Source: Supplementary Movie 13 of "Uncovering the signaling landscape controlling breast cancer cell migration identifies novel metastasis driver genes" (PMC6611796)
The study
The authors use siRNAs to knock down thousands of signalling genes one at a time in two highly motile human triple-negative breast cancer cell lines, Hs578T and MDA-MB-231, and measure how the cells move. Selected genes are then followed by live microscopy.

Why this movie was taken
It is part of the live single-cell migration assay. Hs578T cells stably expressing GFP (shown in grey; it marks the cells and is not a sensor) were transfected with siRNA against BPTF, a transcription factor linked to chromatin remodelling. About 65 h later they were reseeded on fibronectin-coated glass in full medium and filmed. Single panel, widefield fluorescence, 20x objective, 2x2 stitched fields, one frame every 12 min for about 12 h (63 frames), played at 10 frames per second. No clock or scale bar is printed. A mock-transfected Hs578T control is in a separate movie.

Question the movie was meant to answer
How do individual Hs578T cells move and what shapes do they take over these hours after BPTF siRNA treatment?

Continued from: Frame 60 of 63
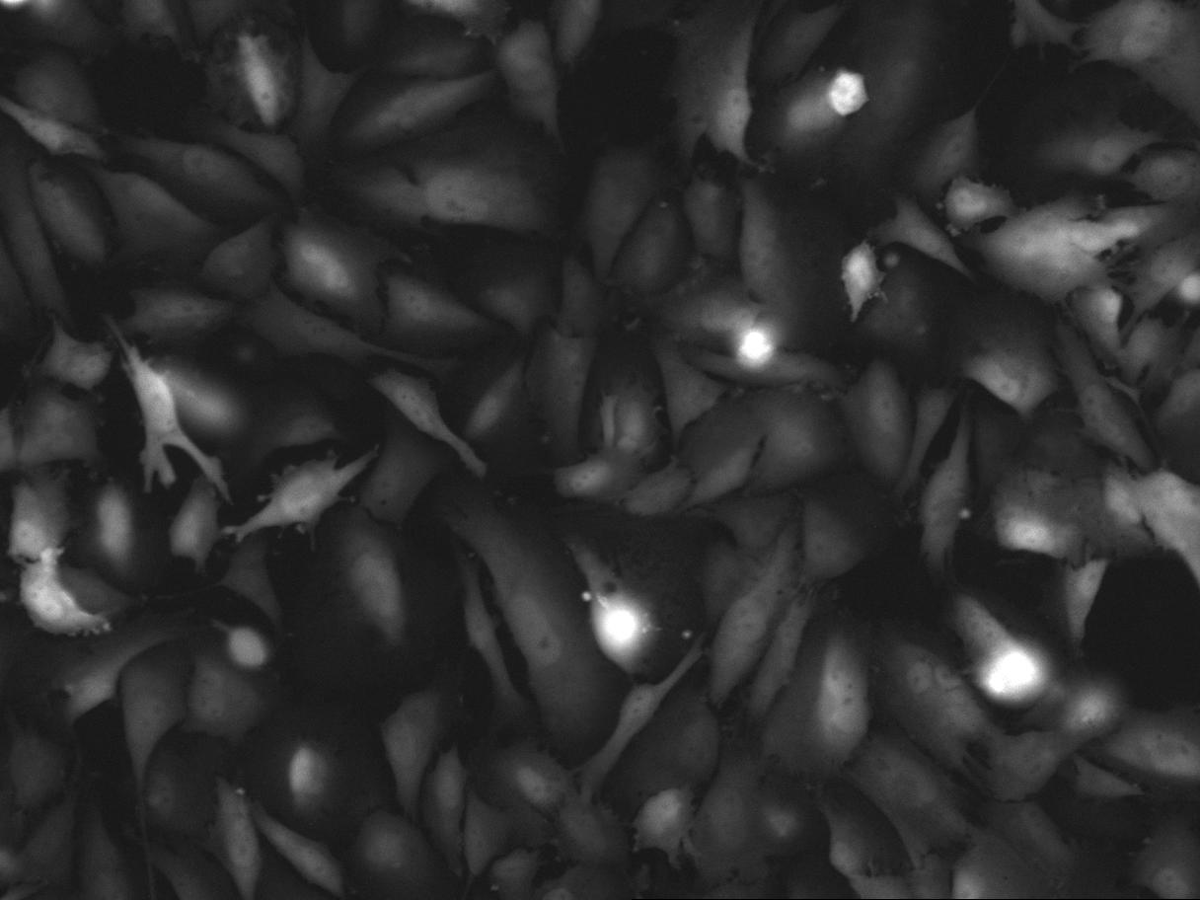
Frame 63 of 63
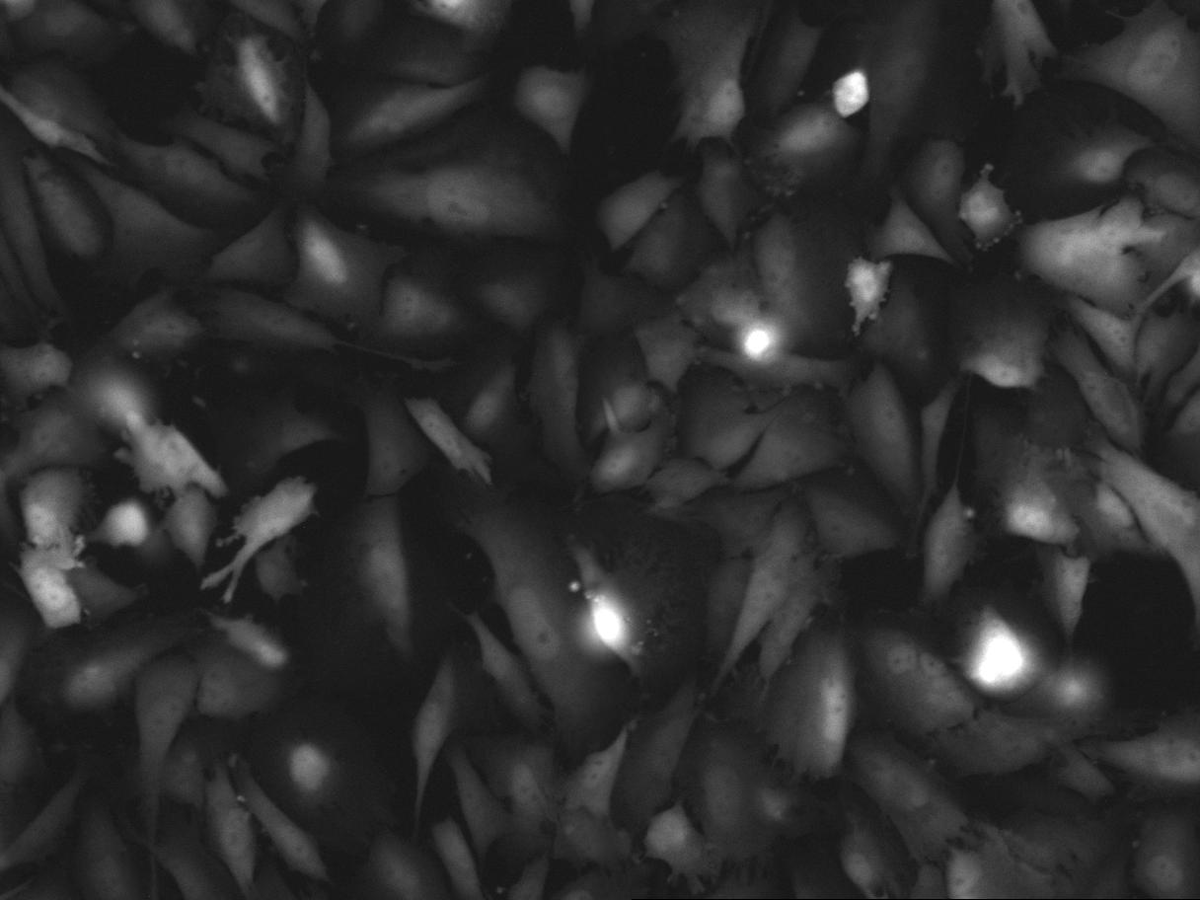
The tailed cell left of centre now resolves its competition between two ends, and the lower one wins. Its upper process thins and withdraws over about 24 minutes, while the lower branches merge into a broad ragged edge and a single point, leaving a compact wedge. Probably the upper adhesions failed under contraction, undoing its earlier front reversal. The spindle beside it instead lengthens and forks its lower end, then pulls in its opposite point in the last 12 minutes, with little body travel.

The small oval below them elongates again with a ragged end and no daughters, so brief adhesion loss now fits better than mitosis. Meanwhile, a ridge-shaped cell nearby collapses into a bright, pointed body within 12 minutes. Below the centre, the former sphere stretches along the flat neighbour it had moved onto and becomes a pointed spindle. It may be re-spreading, but the two cells overlap, so the points could belong to the neighbour.

The compact pair still only sprout spikes, and the upper sphere ends undivided after about nine hours. Over the movie, most cells remodel faster than they travel, but this movie alone cannot attribute that to BPTF loss.

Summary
Hs578T cells crawl by pushing out protrusions, gripping fibronectin and contracting to free the rear; these steps are inferred, because GFP reports only shape. In this near-confluent layer most cells remodelled faster than they travelled. Over the first 3 h, polarity was unstable: an upper-central cell advanced into a gap behind a repeatedly forking front, then released its rear strand at about 3.2 h. Between 3.2 and 4.4 h three spread cells rounded without visible daughters, and met different fates: one stayed round to the end, one faded away at about 8.2 h, and the lower-centre one developed a tapered body and travelled about six of its own diameters before leaving the field. From 5.6 to 9 h cells turned their axes in place, gaps opened and closed, and a large central cell lost its skirt within 12 min (7.2 h), re-spread briefly, then became a tethered body and finally a sphere by 9 h. At the lower right edge a cell that rounded by 7.8 h was probably two daughters by 9.4 h. From 9 to 12.4 h fronts started, failed and reversed; a tailed cell left of centre extended its upper end, then withdrew it and ended as a compact wedge. Net movement probably depended on whether one front persisted and the opposite adhesions let go.

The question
After BPTF siRNA, individual cells move in short, interrupted steps with frequent turning and reversal, and a minority travel. Shapes range from broad flat cells with a thick central ridge, through spindles, tailed and forked cells, to compact spiky cells and spheres, and cells switch among them within 12 to 60 min. Frames 1, 19, 38, 50 and 63 show the range; frames 11 to 19 and the lower-centre sphere in frames 30 to 50 show the clearest travel, and 46 to 63 show reversal. The movie answers the descriptive question partly: shapes are clear, but crowding makes many tracks uncertain. A rough whole-field estimate gives median image motion per frame of about 60% of that in the mock movie. This is one field each, the mock field looks sparser, and the estimate mixes shape change with travel, so it only suggests slower movement. It cannot establish a BPTF effect without replicates at matched density and knockdown measurements.

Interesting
First, the upper sphere stayed round for nine hours (frames 18 to 63), and the very bright lower-right cell stayed compact for about ten, with no visible daughters, whereas the probable division at the right edge needed less than an hour as a sphere. Long rounding could mean mitotic arrest, poor attachment or death. The mock movie also has cells that stay round for hours, so it is not specific to BPTF siRNA. I am confident about the shape but not the cause; label histone H2B and a death marker.

Second, collapse is sometimes reversible. A small oval left of centre collapsed and re-elongated (frames 60 to 63), and the lower-centre sphere became a moving, tapered cell. The central sphere of frame 50 can be followed into the pointed body of frame 63, but it overlaps a neighbour, so re-spreading, riding and engulfment remain open. Transient adhesion loss is plausible, with moderate confidence for the first two and low for the third; image paxillin and a myosin reporter every minute, in two-colour mixed cultures.

Third, the tailed cell's reversal suggests that its two ends compete as alternating front and rear. I am fairly sure of the shape sequence, less so of the mechanism; image F-actin and adhesions, reduce contractility with a ROCK inhibitor, and repeat at low density.

